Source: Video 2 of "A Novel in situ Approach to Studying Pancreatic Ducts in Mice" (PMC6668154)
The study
The authors inject agarose into the common bile duct of C57BL/6 mice (8-16 weeks old), cut the fresh pancreas into slices 140 µm thick, and test whether such slices can be used to study the structure and function of pancreatic duct cells.

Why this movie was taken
To follow calcium and cell position in a slice containing an intralobular duct, exposed to the bile acid chenodeoxycholic acid (CDCA, 1 mM, in the perfusion). Slices were loaded with the calcium dye Oregon Green 488 BAPTA-1 and imaged by confocal microscopy (20x objective, 37°C, acquired at 1 frame per second). Single panel, a computed construct: gray is the baseline image (F0, average of the first 100 unstimulated frames), showing morphology; green is fluorescence at each time minus F0, the calcium signal. Because green is a difference image, movement could also produce it. CDCA is present from 3.07 s of the video onwards, apparently playback time; the real time per movie frame is not stated. No clock or scale bar is visible in the frames supplied.

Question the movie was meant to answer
Do calcium signal and cell position in the duct change during CDCA exposure, where and when, and can any green signal be told apart from movement?

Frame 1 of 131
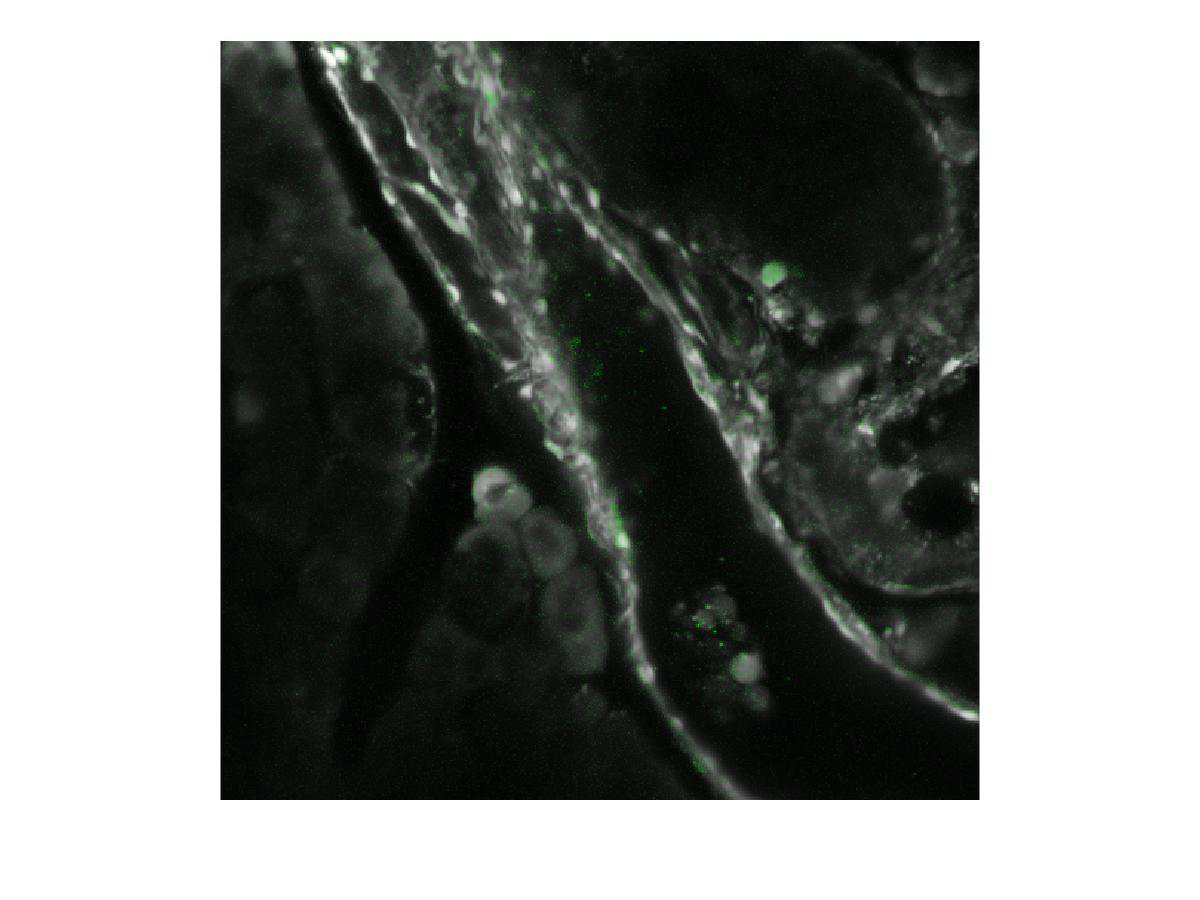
The pancreatic duct is a tube of epithelial cells that carries acinar enzymes toward the gut and adds bicarbonate-rich fluid, with calcium helping to control that secretion. Here its two thin walls, dye-loaded and studded with small, bright cell-sized spots, enclose a wide dark lumen, roughly 105 µm across in its lower part and probably still held open by the injected agarose. Dimmer rounded bodies lie outside the walls; at roughly 25-60 µm they are probably small acini or swollen acinar cells rather than ordinary single cells. The loose strands along the upper duct may be periductal connective tissue or the wall of a neighbouring vessel. A cluster of rounded cells sits in the lumen, possibly shed or damaged during slicing.

The experiment will mimic bile reflux. In isolated guinea pig ducts, 0.1 mM CDCA evokes short calcium oscillations and stimulates ion transport, whereas 1 mM causes a sustained calcium rise, mitochondrial injury and severely inhibited bicarbonate secretion (PMC4938025).

The tissue is now unstimulated and near rest: Oregon Green BAPTA-1 shows little increase over baseline across most of the wall. The exceptions are a few wall spots, notably on the lumen-facing side of one wall, and one round cell outside the duct. These could be spontaneous calcium activity, but a slight displacement from the averaged baseline would also leave such thin edge signals. The isolated round cell, filled throughout, fits a calcium rise better, though one frame cannot settle it.

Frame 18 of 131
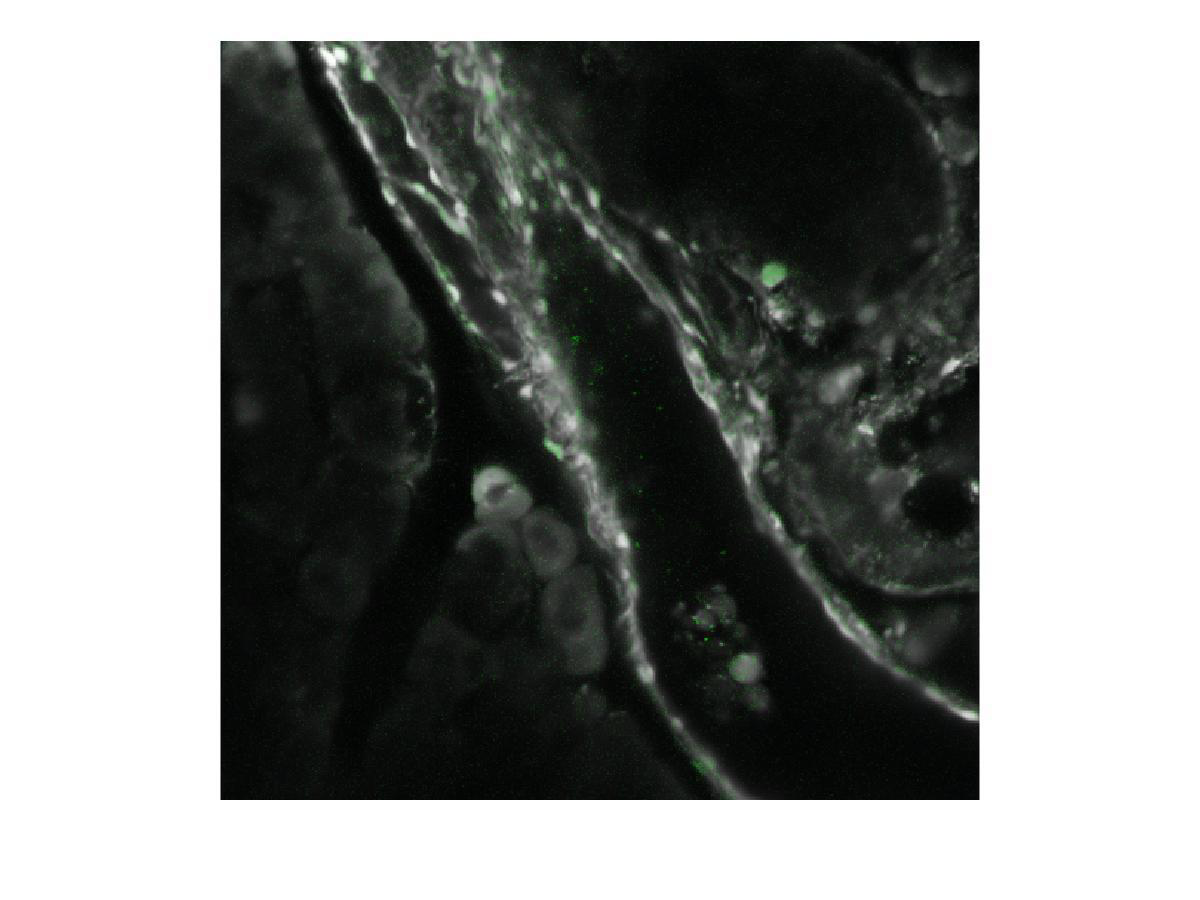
The duct epithelium as a whole stays at rest. Individual wall sites show brief, uncoordinated signals, as expected from spontaneous calcium release in single cells rather than a shared response to bile acid. The signal on the lumen-facing wall fades within the first few frames. A site in the upper part of the opposite wall brightens late in the interval, and a spot then appears on the outer side of the first wall. Because neighbouring stretches of wall do not light up with them, these look more like local calcium transients than a shift of the whole slice, though a small local movement remains possible. The unchanging morphology cannot exclude it, since that image is a fixed average.

The round cell outside the duct stays above its baseline throughout. This fits sustained calcium elevation, perhaps in a stressed cell, but slow dye loss during the baseline period could also contribute. No spreading wave or wall-wide rise marks CDCA's arrival, and this is probably still the unstimulated period.

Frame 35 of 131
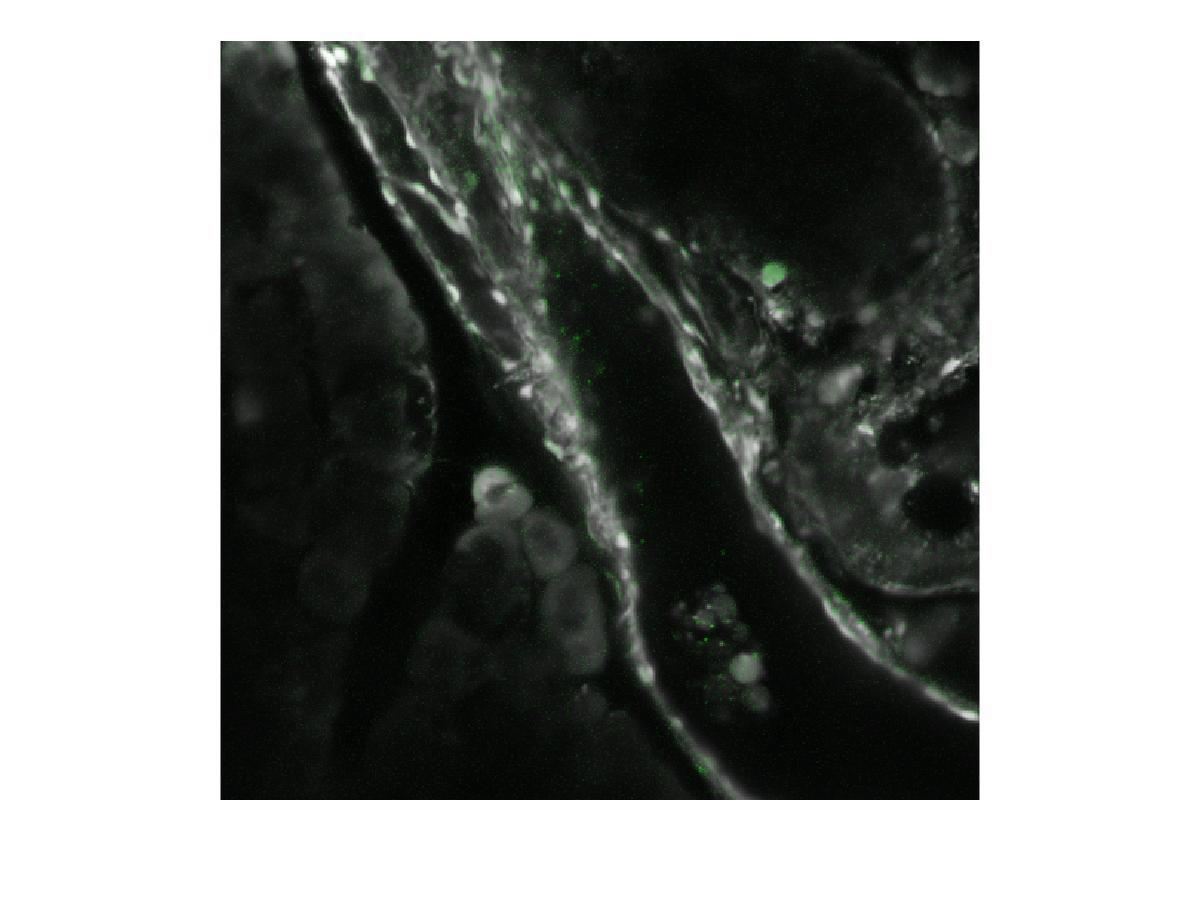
The duct still shows no shared calcium response. Activity is confined to scattered cells and is now most evident where the two walls converge among the loose strands. There, several small, cell-sized spots rise above baseline soon after the previous frame. Neighbouring spots then brighten and fade at different moments, and the group has weakened again by now. This asynchrony fits independent calcium release from internal stores, with pumps clearing each rise, better than displacement of the whole region. Slight local flexing could still contribute, and these may be stromal rather than duct cells.

The spot on the outer side of the first wall persists briefly and then fades to near baseline, so it was transient. A site among the strands outside the opposite wall also flares briefly. By contrast, the isolated round cell stays elevated, unlike the cells that recover.

With no sustained rise along either wall, a CDCA effect is not yet evident, whether or not the bile acid has arrived.

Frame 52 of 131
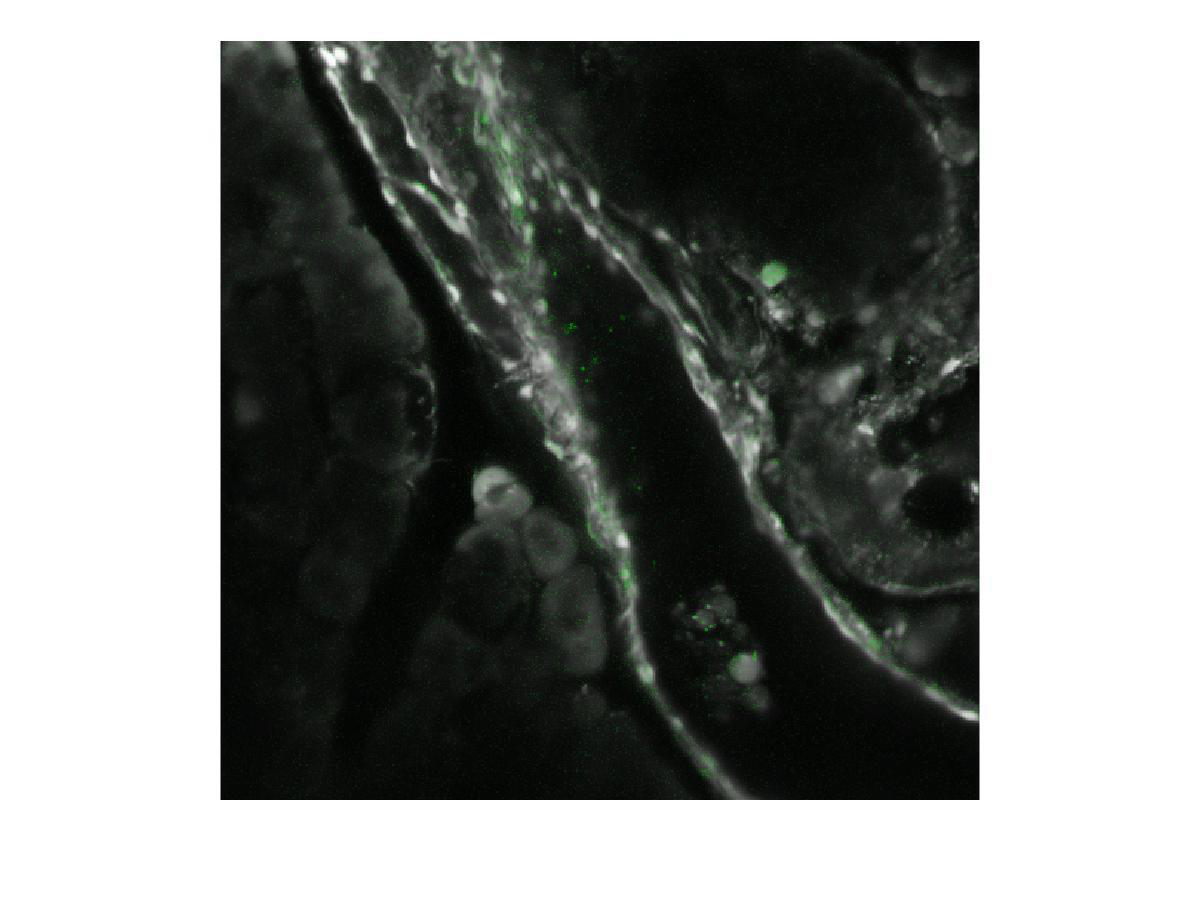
The first duct wall begins to brighten near the end of this interval, so local, asynchronous activity is giving way to signal over longer stretches of tissue. Midway, a few elongated spots in the opposite wall and its neighbouring strands rise and fade, then one cell-sized spot higher in that wall does the same, as expected from independent calcium release and clearance. Late on, the strands where the walls converge brighten from their upper end, and the signal then extends downward toward the lumen.

From frame 50, a lower stretch of the first wall, beside the rounded, probably acinar cells, also rises to about twice its earlier level and stays there. Near-simultaneous signals at separate sites could mark the start of a shared response to CDCA. The wall signal mostly follows the wall's own dye pattern rather than one side of it, which fits calcium in the lining cells better than a sideways shift; thin outlines on part of the outer border mean slight flexing may contribute. Most of the opposite wall and the probable acinar cells remain near baseline, and the isolated round cell stays elevated. No wall-wide sustained rise, and therefore no clear bile-acid effect, is established yet.

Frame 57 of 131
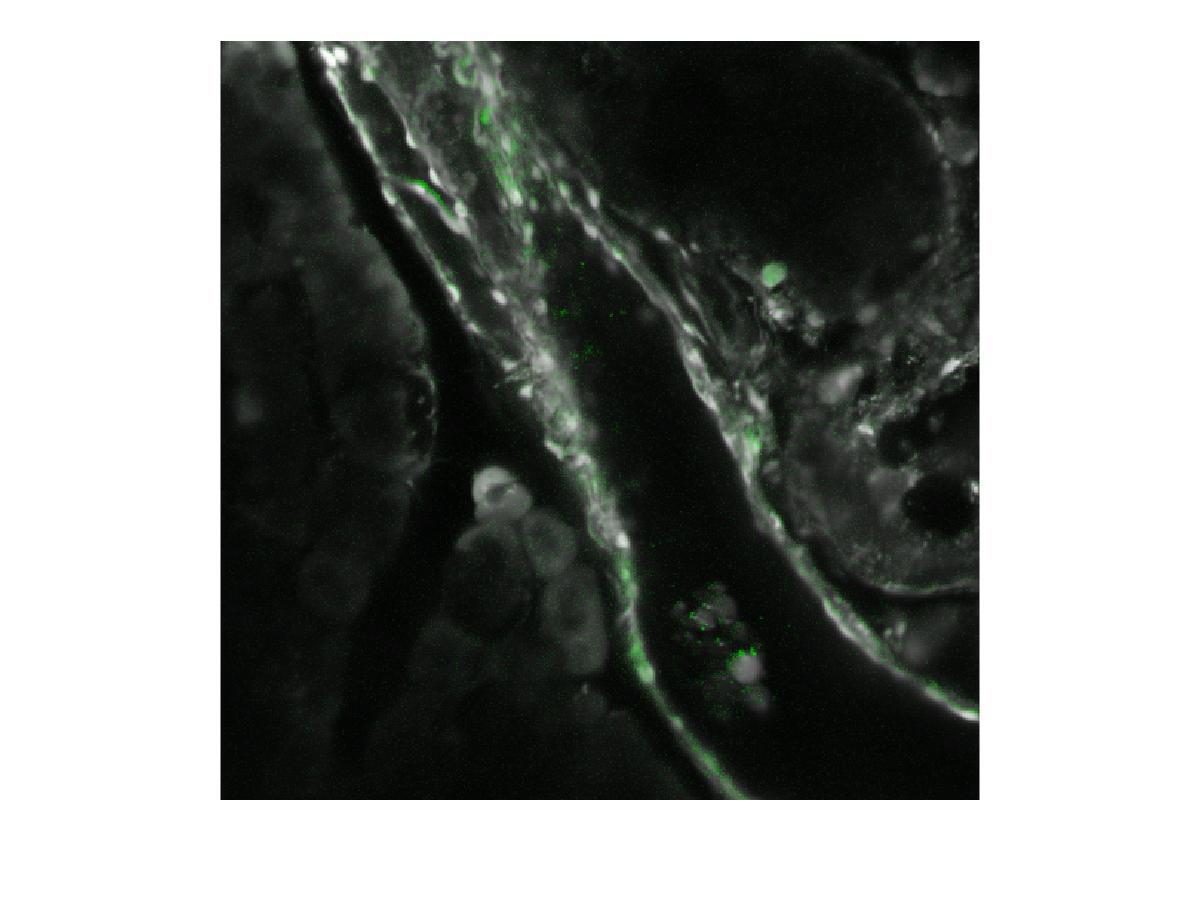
The wall beside the rounded, probably acinar cells now keeps its signal and extends it. The patch seen at the previous frame persists, and by now the signal continues down the thin lower wall, filling it more than outlining it. This persistence and spread strengthen the case for calcium rising in a run of neighbouring duct cells, perhaps an early CDCA response. At one point midway, however, some signal lies along the wall's outer edge, so a slight outward shift may contribute.

Elsewhere, cells respond separately: a slender strand outside the upper duct brightens over the last few frames, and a site on the outer side of the opposite wall joins at the end. The strands where the walls converge remain active but fluctuate. Speckles and edge signal on the luminal cells fit jostling of loose cells at least as well as calcium.

Most of the opposite wall and the probable acinar cells stay near baseline, so any duct response is still regional.

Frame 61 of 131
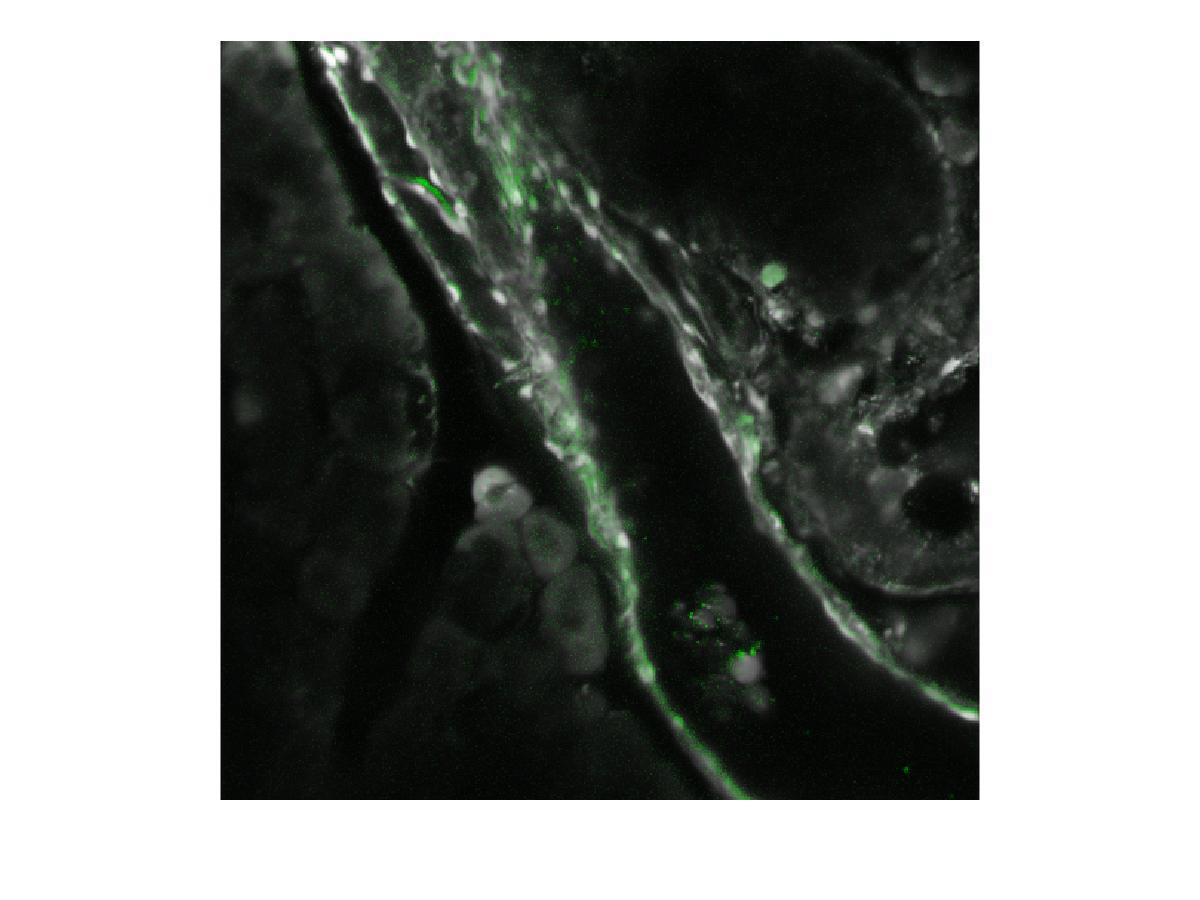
Raised signal is spreading up the first duct wall, from the stretch beside the rounded cells into the thicker part above. Successive levels of this wall leave baseline over frames 52-59, the highest last. The thick part brightens over the next two frames, peaks in its upper portion midway, then dims there while its middle stays raised. Patchy signal within the wall, following its own dye pattern, fits neighbouring duct cells being recruited one after another, probably by calcium release from internal stores as CDCA reaches them. Its upward order could reflect cell-to-cell spread or uneven bile acid arrival.

Movement is also becoming harder to dismiss. The slender strand outside the upper duct, which I read as a cell responding, now carries signal along one edge, better explained by sideways displacement. The converging strands dim just as the thicker wall peaks, then recover, so flexing may add to both signals. The thinnest lower wall also looks more outlined than before.

The rounded, probably acinar cells beside the first wall begin a slow, faint rise through their bodies. The site outside the opposite wall persists until frame 60 and starts to fade at 61, and most of that wall stays near baseline, so the response remains regional.

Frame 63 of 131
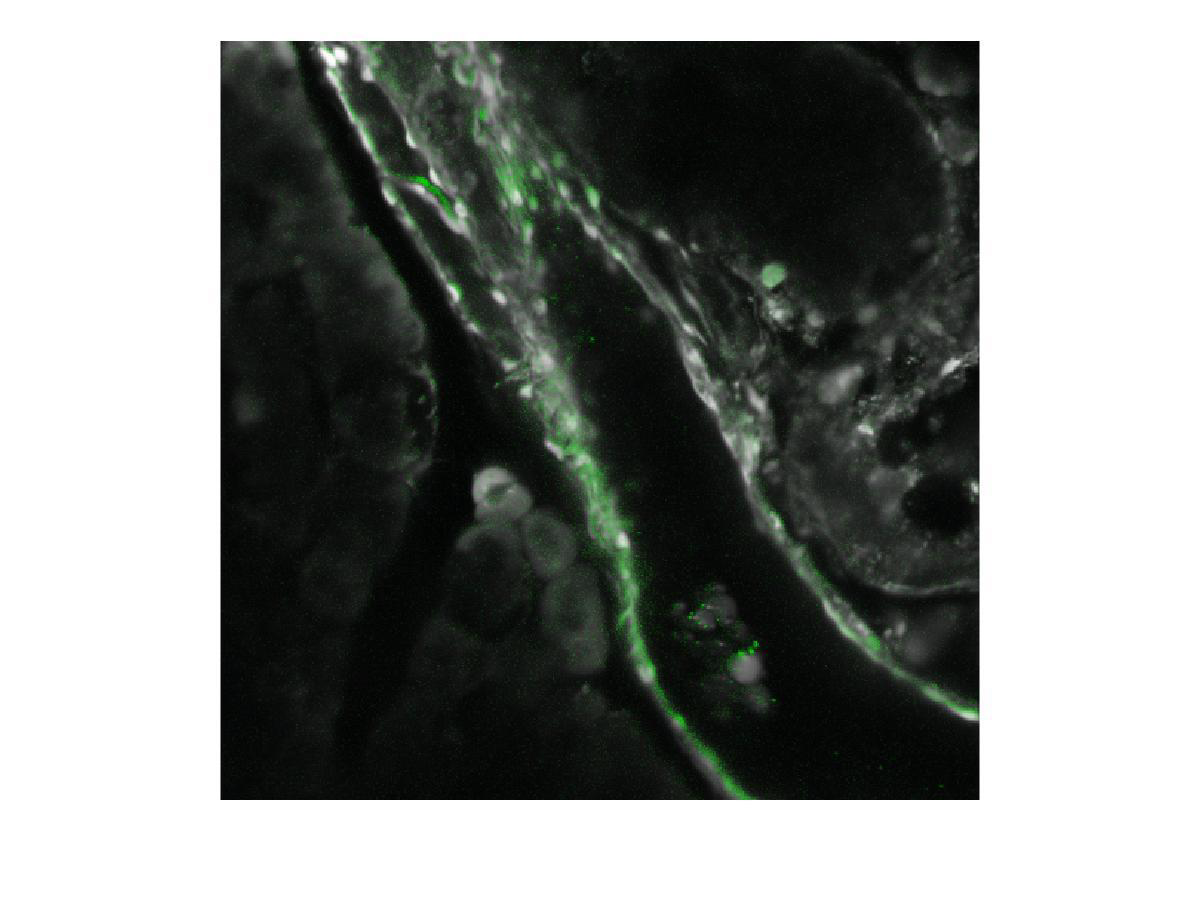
Calcium is probably still rising in the first duct wall. Over these two frames the signal strengthens by about half in the thicker stretch and continues into the thin wall below. It fills much of the thicker wall and follows its dye pattern, which fits neighbouring duct cells responding together, perhaps to CDCA. The rounded, probably acinar cells beside it rise too, but slowly: their faint signal is now about twice its early level. That could be a weaker, later calcium rise or a small change in depth.

The lowest wall is less convincing as a calcium response. Its signal now hugs the lumen-facing edge, leaving the outer side near baseline, so that stretch has probably bent or shifted toward the lumen. The slender strand and a luminal cell keep signal along one edge too, so movement and calcium probably overlap.

The site outside the opposite wall continues to fade, showing that it was a transient event. A small patch lower in that wall brightens instead, and a few cell-sized spots intensify near where the walls converge. These look like separate local events; the opposite wall still has no shared response.

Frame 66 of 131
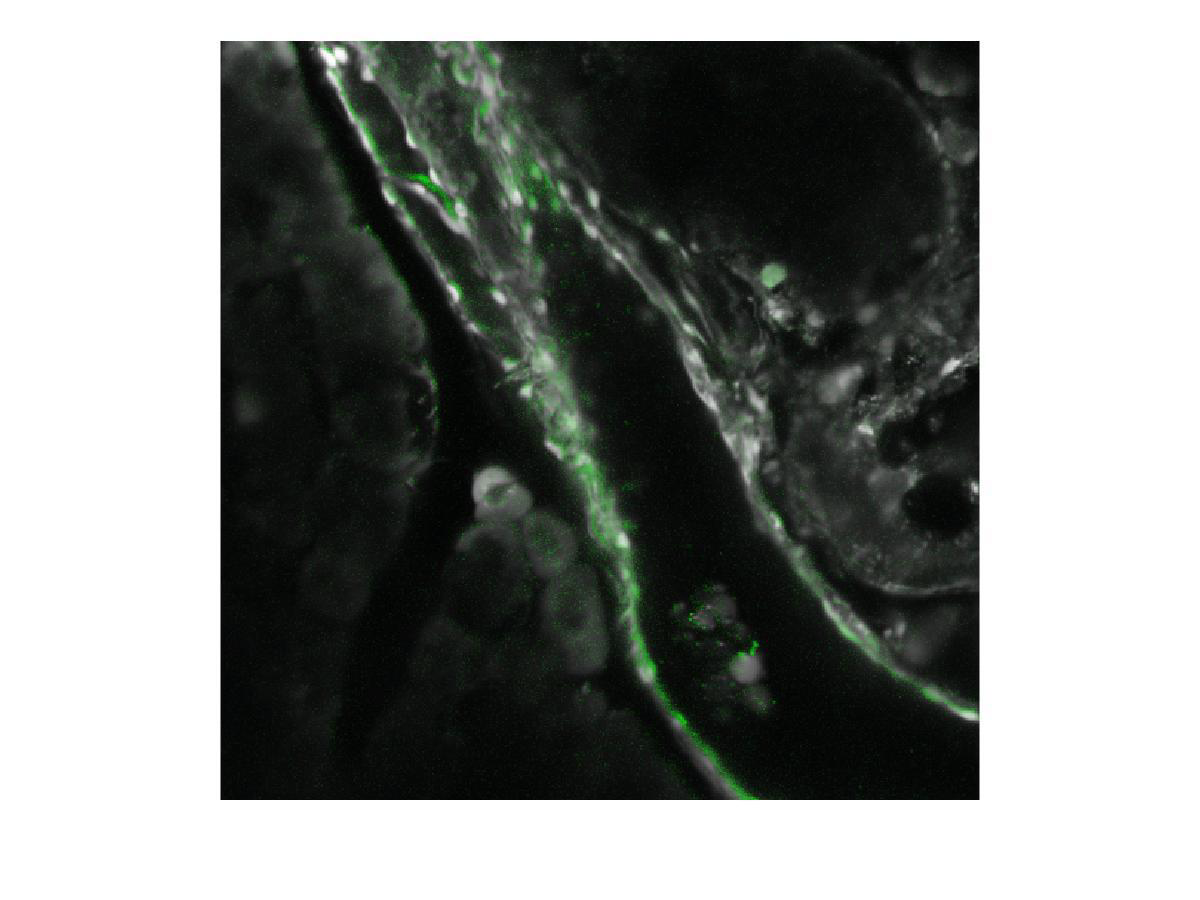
The rise in the first duct wall pauses, with calcium there probably held at a raised level. Its thick stretch stays raised: the upper part brightens briefly in the next frame and then eases, while the middle changes little. Sustained signal inside the wall fits continued calcium release or entry balanced by pumps, possibly driven by CDCA. The adjacent, probably acinar cells do not pause with it; their faint signal keeps climbing gradually, so the two tissues follow different time courses.

Movement is becoming clearer alongside it. In the thin wall below, signal follows the lumen-facing edge over a longer stretch. Faint rims also appear on the duct-facing border of the tissue across the gap, on the same side as the signal along the slender strand. Separate structures edged on the same side suggest a shared displacement, so edge signal in this wall should not be counted as calcium.

Where the walls converge, one cell-sized spot fades while another persists, which favours separate cellular activity. The opposite wall shows only thin local streaks and no shared rise.

